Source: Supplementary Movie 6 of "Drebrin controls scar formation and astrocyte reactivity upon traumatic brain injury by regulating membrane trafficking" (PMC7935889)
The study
The authors work on drebrin (DBN), an actin-binding protein, in mouse astrocytes responding to injury. They compare wild-type and Dbn-/- (knockout) cells, in the brain after a stab wound and in culture after a scratch wound, and film membrane compartments in living cultured cells.

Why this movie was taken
EGF was used to stimulate membrane uptake by macropinocytosis. The movie is a magnified view of leading edges of cultured cortical astrocytes expressing GFP-RAB8A, a fluorescently tagged small GTPase that marks a membrane trafficking compartment. Left panel: DBN+/+ (wild type); right panel: DBN-/-. Grey scale appears inverted, so darker means more GFP-RAB8A signal; the white area is outside the cell. Images are confocal stacks. Yellow asterisks, where they appear in the DBN-/- panel, are the authors' marks, not signal. In the related full-view movie, cells were scratch-injured, starved for 2 h after 24 h of injury, then filmed for 10 min from EGF addition; the exact timing of this magnified clip is not stated. No clock or scale bar is visible in the frames seen.

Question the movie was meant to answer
How are GFP-RAB8A-labelled membranes arranged near the leading edge after EGF, how do they change over time, and does this differ between the two genotypes?

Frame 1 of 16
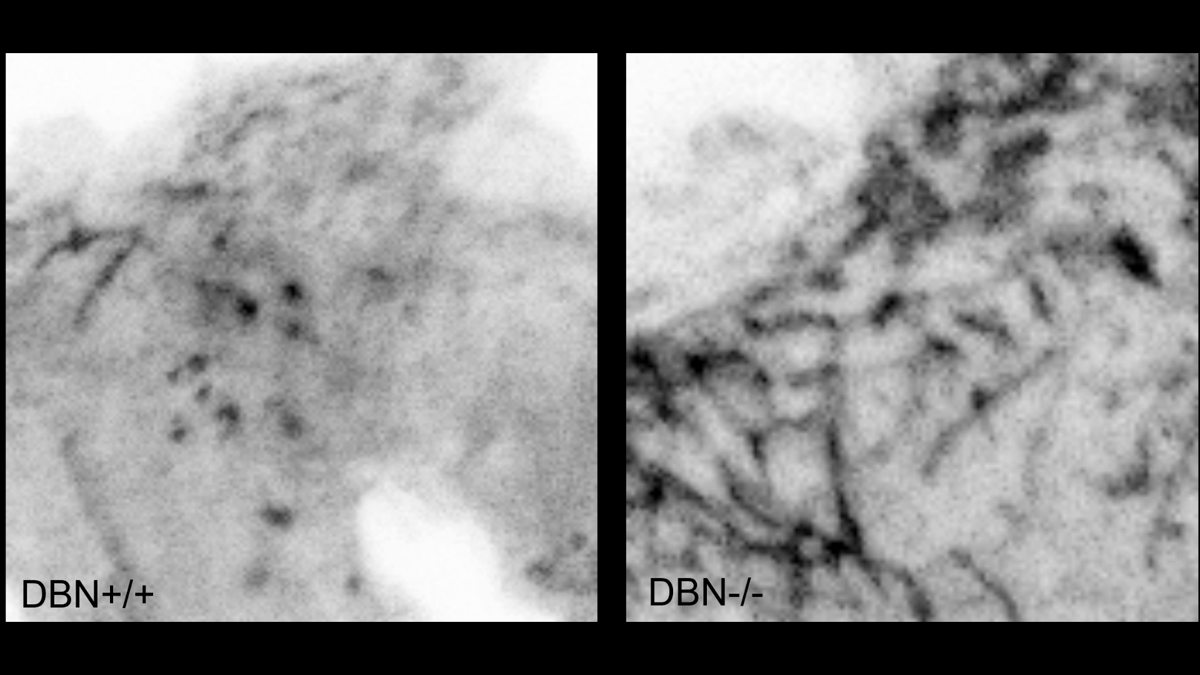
Drebrin-regulated actin and RAB8A-driven membrane traffic meet here at the leading edge of cultured astrocytes. In other cells, GTP-loaded RAB8A sits on tubules and vesicles that carry membrane and receptors such as integrins to the surface, and it also associates with macropinosomes and ruffles. EGF drives actin-dependent ruffling; ruffles that close engulf fluid and plasma membrane, which the cell must then sort and return. Drebrin binds and stabilises actin filaments, so the experiment asks whether RAB8A compartments keep their shape and turnover without it. The full-view film, said to start just after EGF is added, begins one frame later, so this frame may show the cells before EGF.

The wild-type astrocyte holds much of its distinct GFP-RAB8A in separate puncta behind the edge, over a diffuse, probably cytosolic pool. Only a few thin tubules are visible here, near the margin and deeper in the cell. The scarcity is local, because the full view shows long tubules running through the same cell's body. The knockout carries RAB8A on many partly branched tubules close behind its edge, with broad dense patches along the edge that could be ruffles, folded membrane or clustered tubules.

This is not the usual knockout picture: a companion film of injured cells without EGF shows a knockout with very few tubules beside a tubule-rich wild type. The knockout tubules here might reflect local membrane delivery, slow scission or slow clearance. Reporter expression may also differ, so arrangement is safer evidence than intensity.

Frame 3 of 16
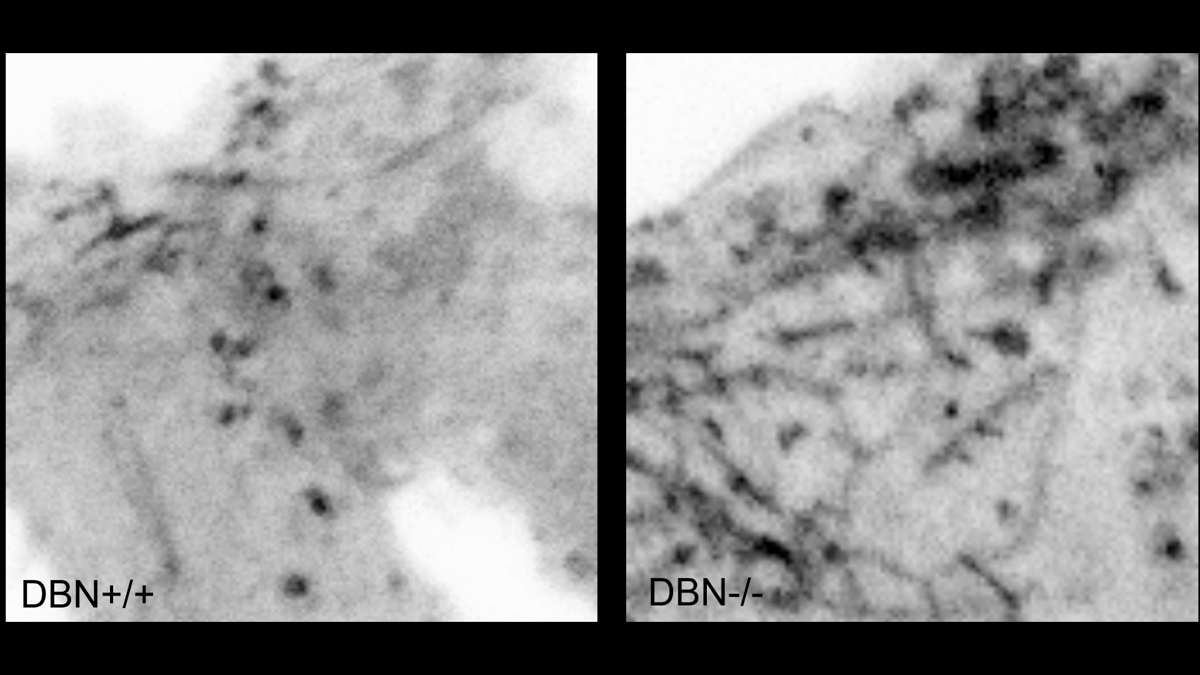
The knockout astrocyte is actively remodelling its RAB8A tubules while keeping many of them, over an interval that may span the addition of EGF. The long tubule that ran into the deep branch point has gone by the next frame, and most short tubules behind the edge have changed or disappeared. A diagonal tubule persists and a new one reaches inward from the dense edge zone. Individual tubules can therefore turn over, which argues against a wholesale block in their clearance. Both cells dim together in the intervening frame, so some tubules may only have left the imaged depth. A rounded body with a thin tail could be a vesicle budding a tubule or a tubule collapsing.

Along its edge, this cell spreads a thin, smooth-rimmed lamella with little RAB8A, while the label stays concentrated in shifting patches behind it. Actin assembly, perhaps already driven by EGF, probably powers this protrusion, so edge advance does not require drebrin here.

The wild-type cell keeps mainly separate puncta. More puncta now appear in its protrusion, perhaps delivered outward or formed locally, while its few marginal tubules rearrange without building a network.

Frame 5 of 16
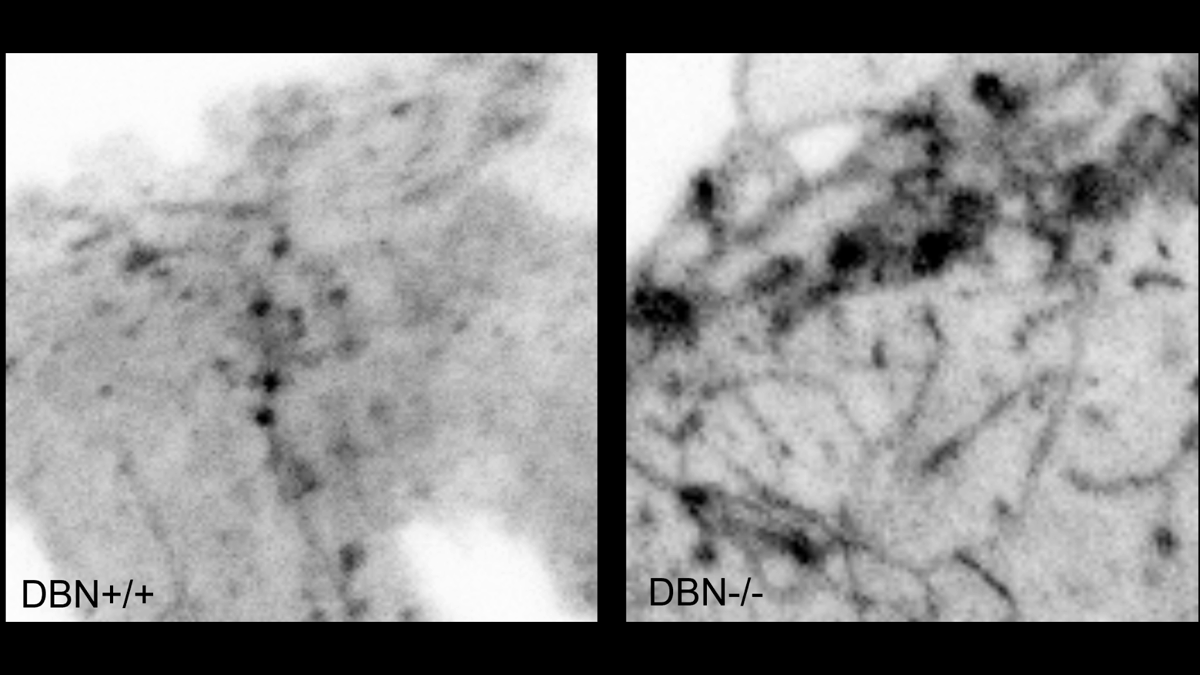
The knockout astrocyte's edge shifts from smooth spreading to ruffling. Its rim becomes scalloped, then thin curved sheets extend outward and surround a label-free gap that looks like outside space. This could be a forming macropinocytic cup or simply overlapping lamellae, and no sealed vesicle is seen. Behind it, RAB8A gathers into fewer, larger dense patches, perhaps folded membrane or clustered carriers.

Deeper in the knockout, short pieces give way to longer, smoother tubules. The diagonal tubule and a long one beside it persist through the interval, while a curved tubule becomes distinct nearby. Some tubules therefore outlast rapid local remodelling, which fits slow scission or stabilisation, although continued membrane supply could do the same.

The wild-type astrocyte also pushes out faint, lobed ruffles, so both cells have active edges. Its marginal tubules briefly lengthen, then largely shorten or vanish, while RAB8A puncta line up above a faint inward thread, possibly a tubule or carriers following a cytoskeletal track.

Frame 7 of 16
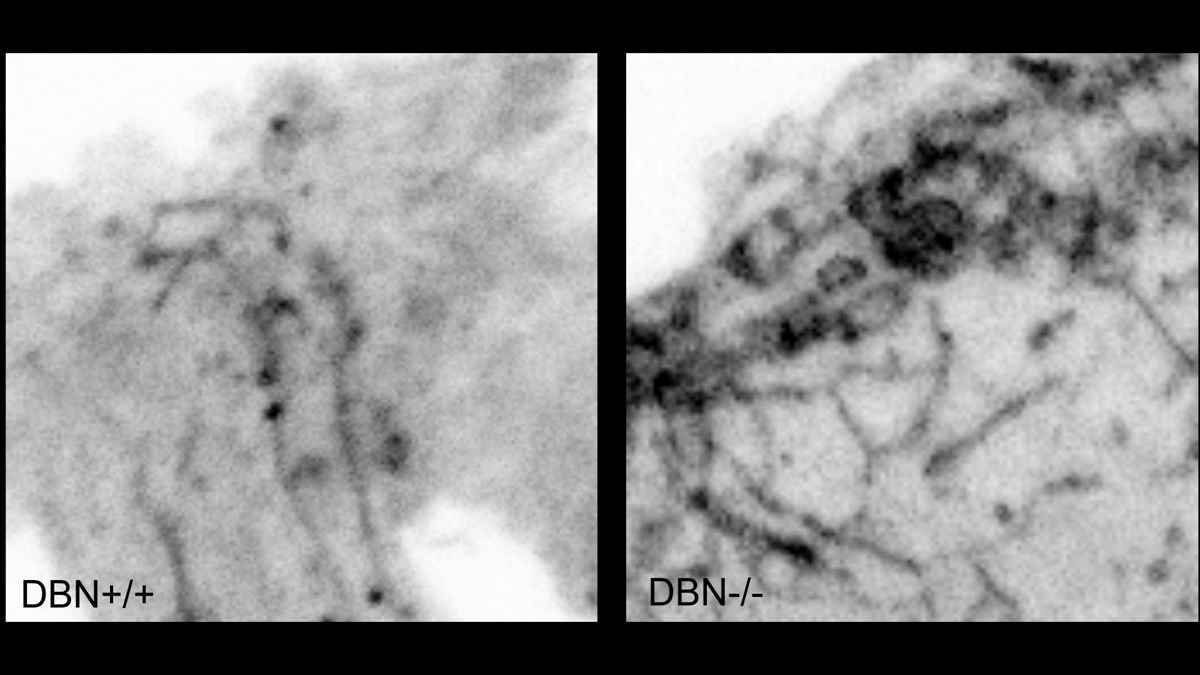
The wild-type astrocyte now extends RAB8A tubules through its leading edge. Its puncta dominate at first, then a long tubule appears beside the punctate row and runs inward, while thin tubules at the margin form an angular, looped array. Puncta may be fusing into or extruding tubules along cytoskeletal tracks, which fits the authors' legend that long wild-type tubules form through smaller particles. Some may instead grow out from the long tubules already present in this cell's body in the full view, and the sudden appearance could partly be a shift in focus. Whether these tubules last is now the useful comparison.

In the knockout, the dense edge patches reorganise into hollow rings and a folded whorl. RAB8A could be outlining macropinosomes or curved ruffles; the images cannot show whether they are sealed. The earlier label-free gap does not persist as a vesicle, and the ruffled margin is reshaped around it. Deeper, the diagonal tubule persists and a branched one sharpens, but the long neighbouring tubule disappears and the curved one shortens, so persistence is selective.

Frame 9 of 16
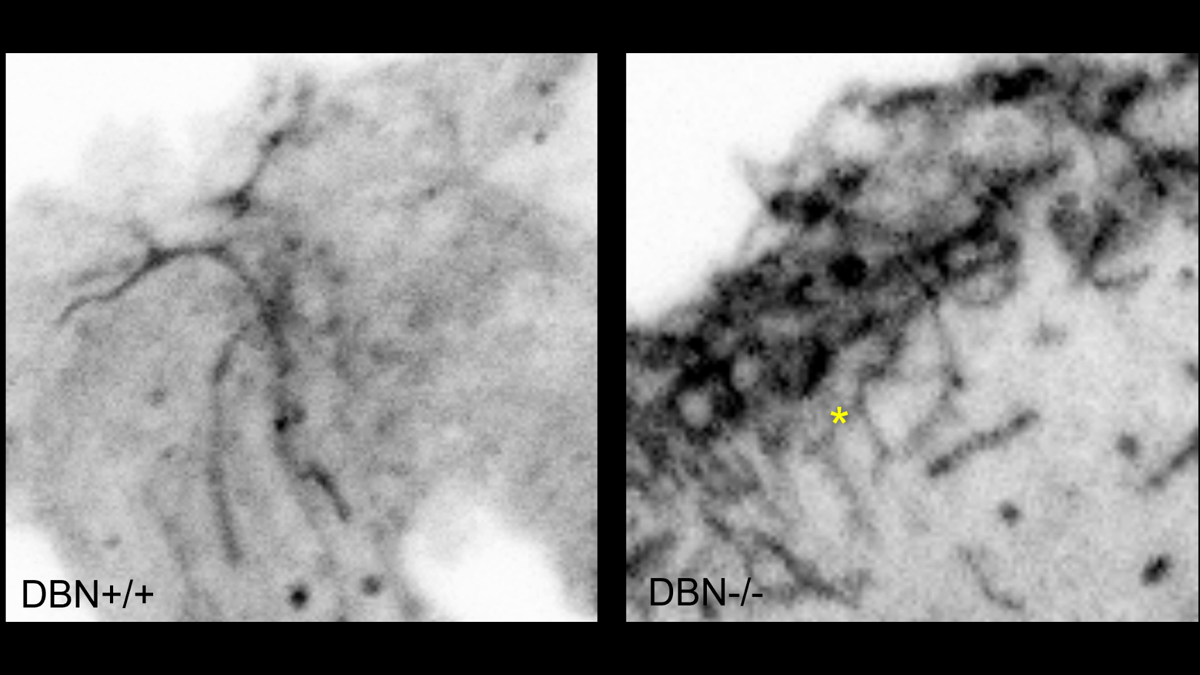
The knockout astrocyte now concentrates RAB8A at its edge: the densely labelled share of its field nearly doubles, from about 14% to 25%, while the wild-type field stays near 2%. The whorl compacts into a dense patch and is then lost within a broader, nearly continuous band. The whole-cell signal barely changes in the full view, so existing RAB8A membrane is probably gathering here rather than more reporter being made. Round, label-free lumens rimmed by RAB8A within the band fit macropinosomes better than the earlier transient gap did, but sealing remains unproven. At the authors' first asterisk, which marks a vacuole-like compartment, curved strands enclose pale pockets just behind the band, so they may be its early outline rather than tubules. Other short tubules fan inward nearby. The diagonal tubule persists but shortens, and the branched one beside the pockets is still recognisable.

The wild-type astrocyte joins its scattered RAB8A membrane into one connected tubular system. The angular loops at its margin break up first; an arched tubule then sharpens and becomes a branched trunk linking the margin to the interior. Carriers probably fuse or tubulate along a shared track, although crossing tubules could look joined. The earlier long inward tubule is lost, so this network forms by rapid replacement.

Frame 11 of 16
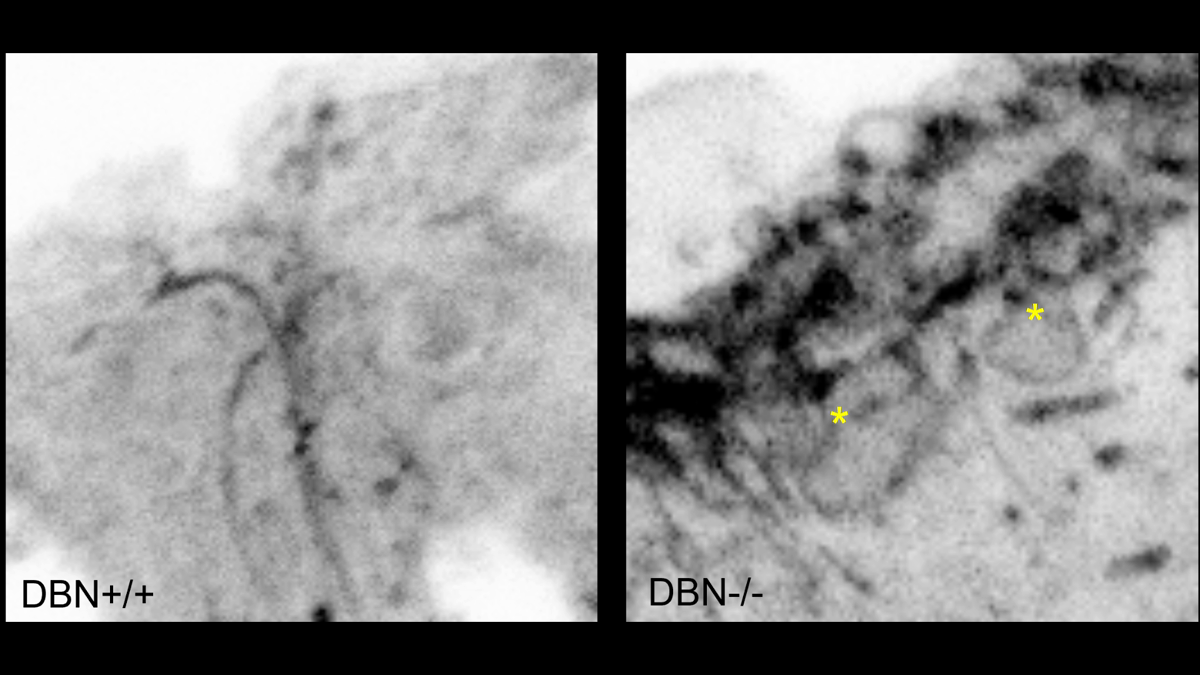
The knockout astrocyte now builds large, rounded RAB8A-rimmed compartments just behind its dense edge band, at the authors' asterisks. A sharp two-lobed outline appears at one, spanning about a third of the length of this cell's nuclei, within a single frame, or roughly 40 s if the 10 min film is evenly sampled. It then broadens into a larger, fainter body. A small ring at the other is followed by a much larger one. Their size, position and speed of appearance fit macropinosomes that swell or fuse, with RAB8A recruited to their membrane, but uptake and sealing are not shown directly. Their later grey interiors may be labelled membrane above or below the focal plane. The first lies where pockets between strands were seen before, so those strands may have become its wall. Beyond the band, a thin RAB8A-poor lamella spreads again, so ruffling and protrusion continue. The diagonal tubule probably persists as a short bar that has shifted and turned.

The wild-type astrocyte keeps its arched trunk and parallel tubule, so its network is not merely fleeting. The trunk looks beaded and then more continuous, perhaps as carriers fuse or move along it, while its marginal arm shortens. No comparably distinct large compartment appears.

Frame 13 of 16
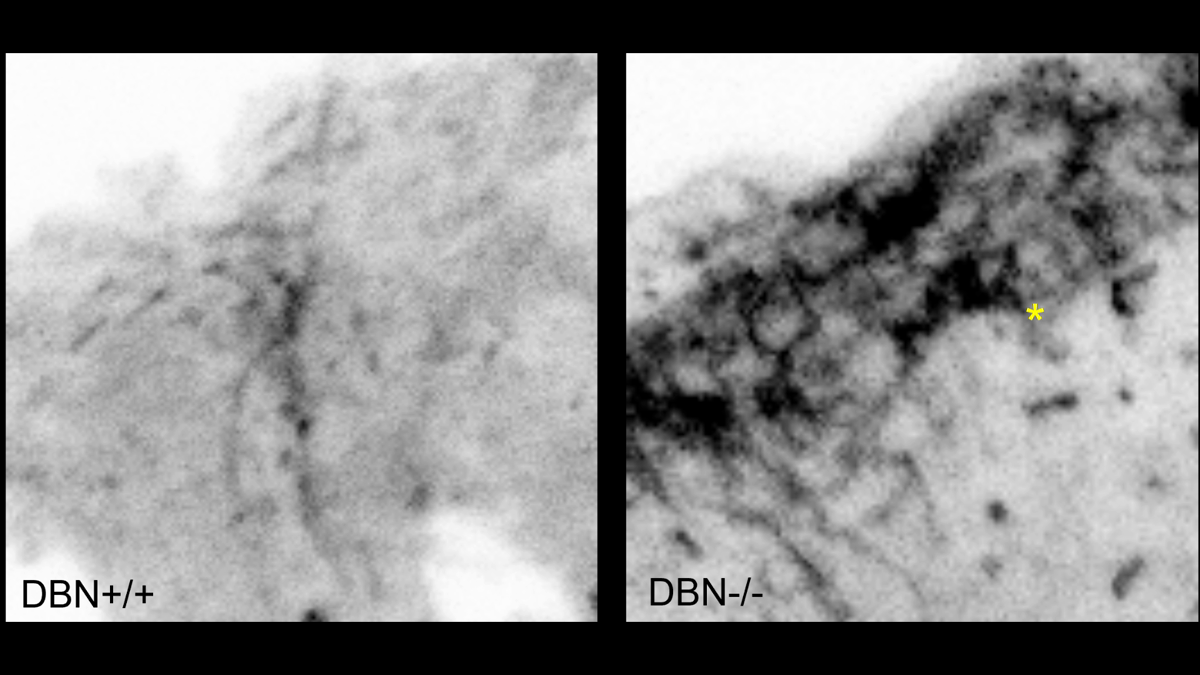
The knockout astrocyte shrinks the two large RAB8A-rimmed compartments almost as fast as it made them. The one nearer the short bar-like tubule contracts by about a third in width, then leaves an irregular remnant that the authors still mark. The other becomes irregular, loses its outline and its mark, while long tubules trail inward from that region. In macrophages, macropinosomes shrink by osmotic fluid loss, which helps them tubulate and bud, but take about 10 min to fall to a fifth of their volume [PMC9203271]. Change this fast could also mean unsealed cups reopening, collapse, fusion or movement out of focus. Another precedent is conversion: many macropinocytic cups in RAW264 macrophages turn into RAB10 tubules instead of closing [PMC8203412]. The compartments are therefore unstable, but their loss does not show normal macropinosome maturation. New RAB8A-rimmed lumens pack the edge band like a honeycomb, suggesting continued formation, while the thin lamella spreads and then withdraws, perhaps folding back into ruffles.

The wild-type astrocyte dismantles its arched marginal arm, passing through a brief loop, and leaves short, separate streaks near the margin. Its inward trunk survives as a beaded line and the parallel tubule fades, so this network is only partly stable. No comparable large compartments appear.

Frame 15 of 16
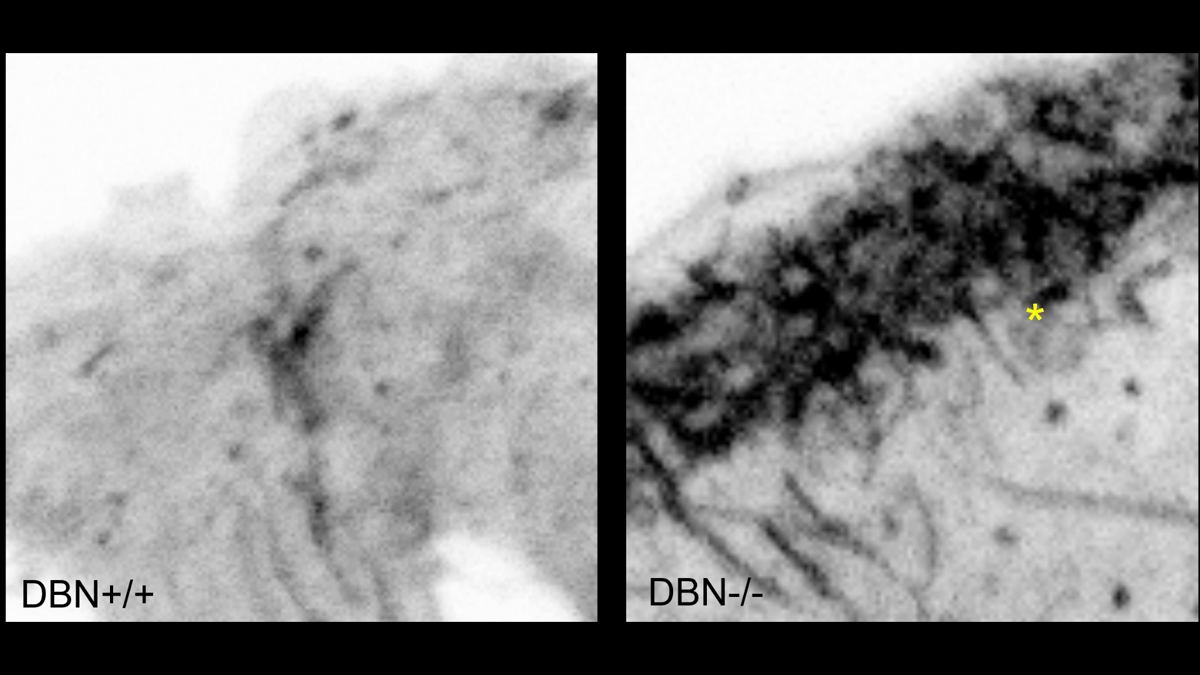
The knockout astrocyte packs its RAB8A membrane more tightly behind the edge while sending fresh tubules inward. The honeycomb lumens largely give way to smaller gaps in a denser band, as if macropinosomes were shrinking or being crowded by folded membrane and carriers. Curved, then straighter tubules extend from the band's inner margin, and a long one crosses the interior, so membrane is probably being exchanged between these sites, in an unknown direction. At the remaining asterisk, the shrunken remnant becomes a faint rounded body again. The authors' unbroken mark treats it as one vacuole-like compartment that shrinks and re-expands, although a change of focus or a new compartment at the same spot could look the same. The short bar, the likely remnant of the diagonal tubule, disappears, so that tubule's stability was limited. Beyond the band, a broad RAB8A-poor lamella spreads quickly, then withdraws into a thread-like, folded rim.

The wild-type astrocyte breaks its trunk into shorter pieces. Short tubules converge into a V, which condenses into a compact cluster above a surviving segment, while thin tubules persist deeper. Its edge still ruffles, yet RAB8A stays sparse there.

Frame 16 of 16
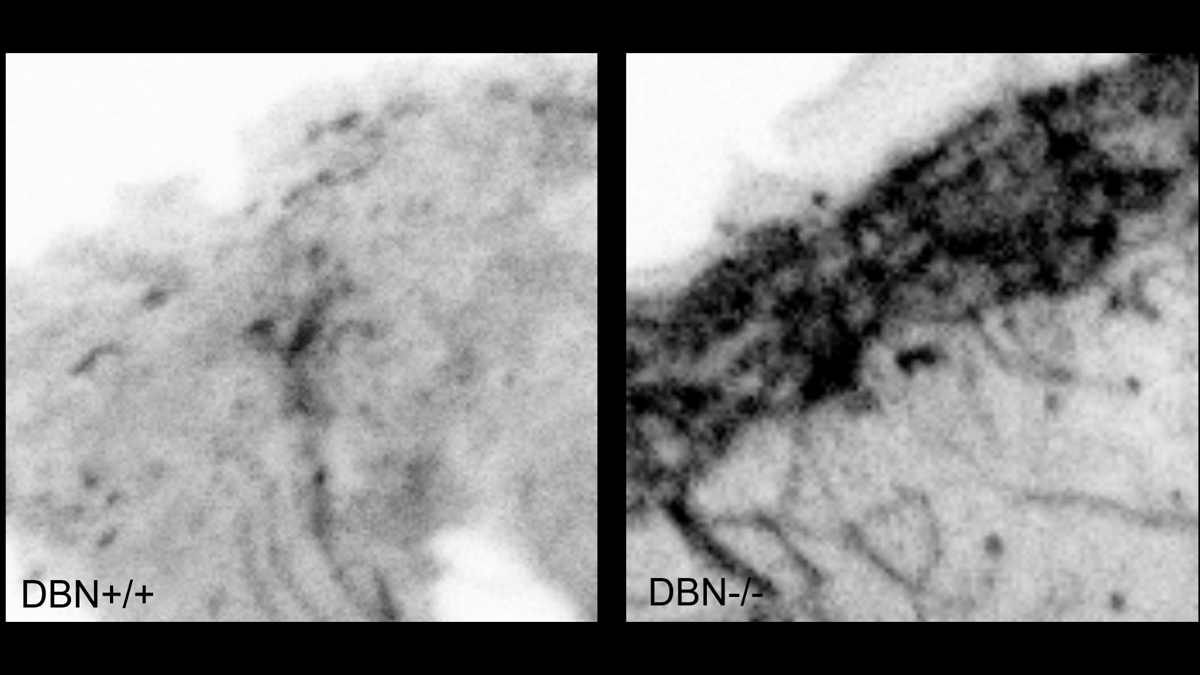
The knockout astrocyte appears to release a piece of RAB8A membrane from its edge band. A dense projection on the band's inner margin becomes a separate, elongated body just inside it, which fits scission of a carrier, although a connection could lie out of focus. The faint rounded compartment loses its clear outline and its asterisk, leaving a grey smudge beside a thin tubule. The band stays dense, with small lumens and a sharper outer border, while a thin, RAB8A-poor lamella spreads beyond it again. The long interior tubule persists but fades; thick short tubules near the cell interior give way to thinner, curved ones.

The wild-type astrocyte loosens its compact cluster into a V with a short curved branch, and the trunk below becomes more continuous. Its RAB8A otherwise remains in puncta and short tubules.

Both cells therefore ruffle and remodel tubules, but only the knockout gathers RAB8A into a thickening edge band with large, unstable compartments. In companion films of other knockout astrocytes, inhibiting Arp2/3 lets RAB8A spread from a similar band, or from a tubule-poor state, into long tubules. Without drebrin, branched actin may therefore hold membrane at the edge and hinder tubule extension. One cell per genotype and unproven uptake leave this open.

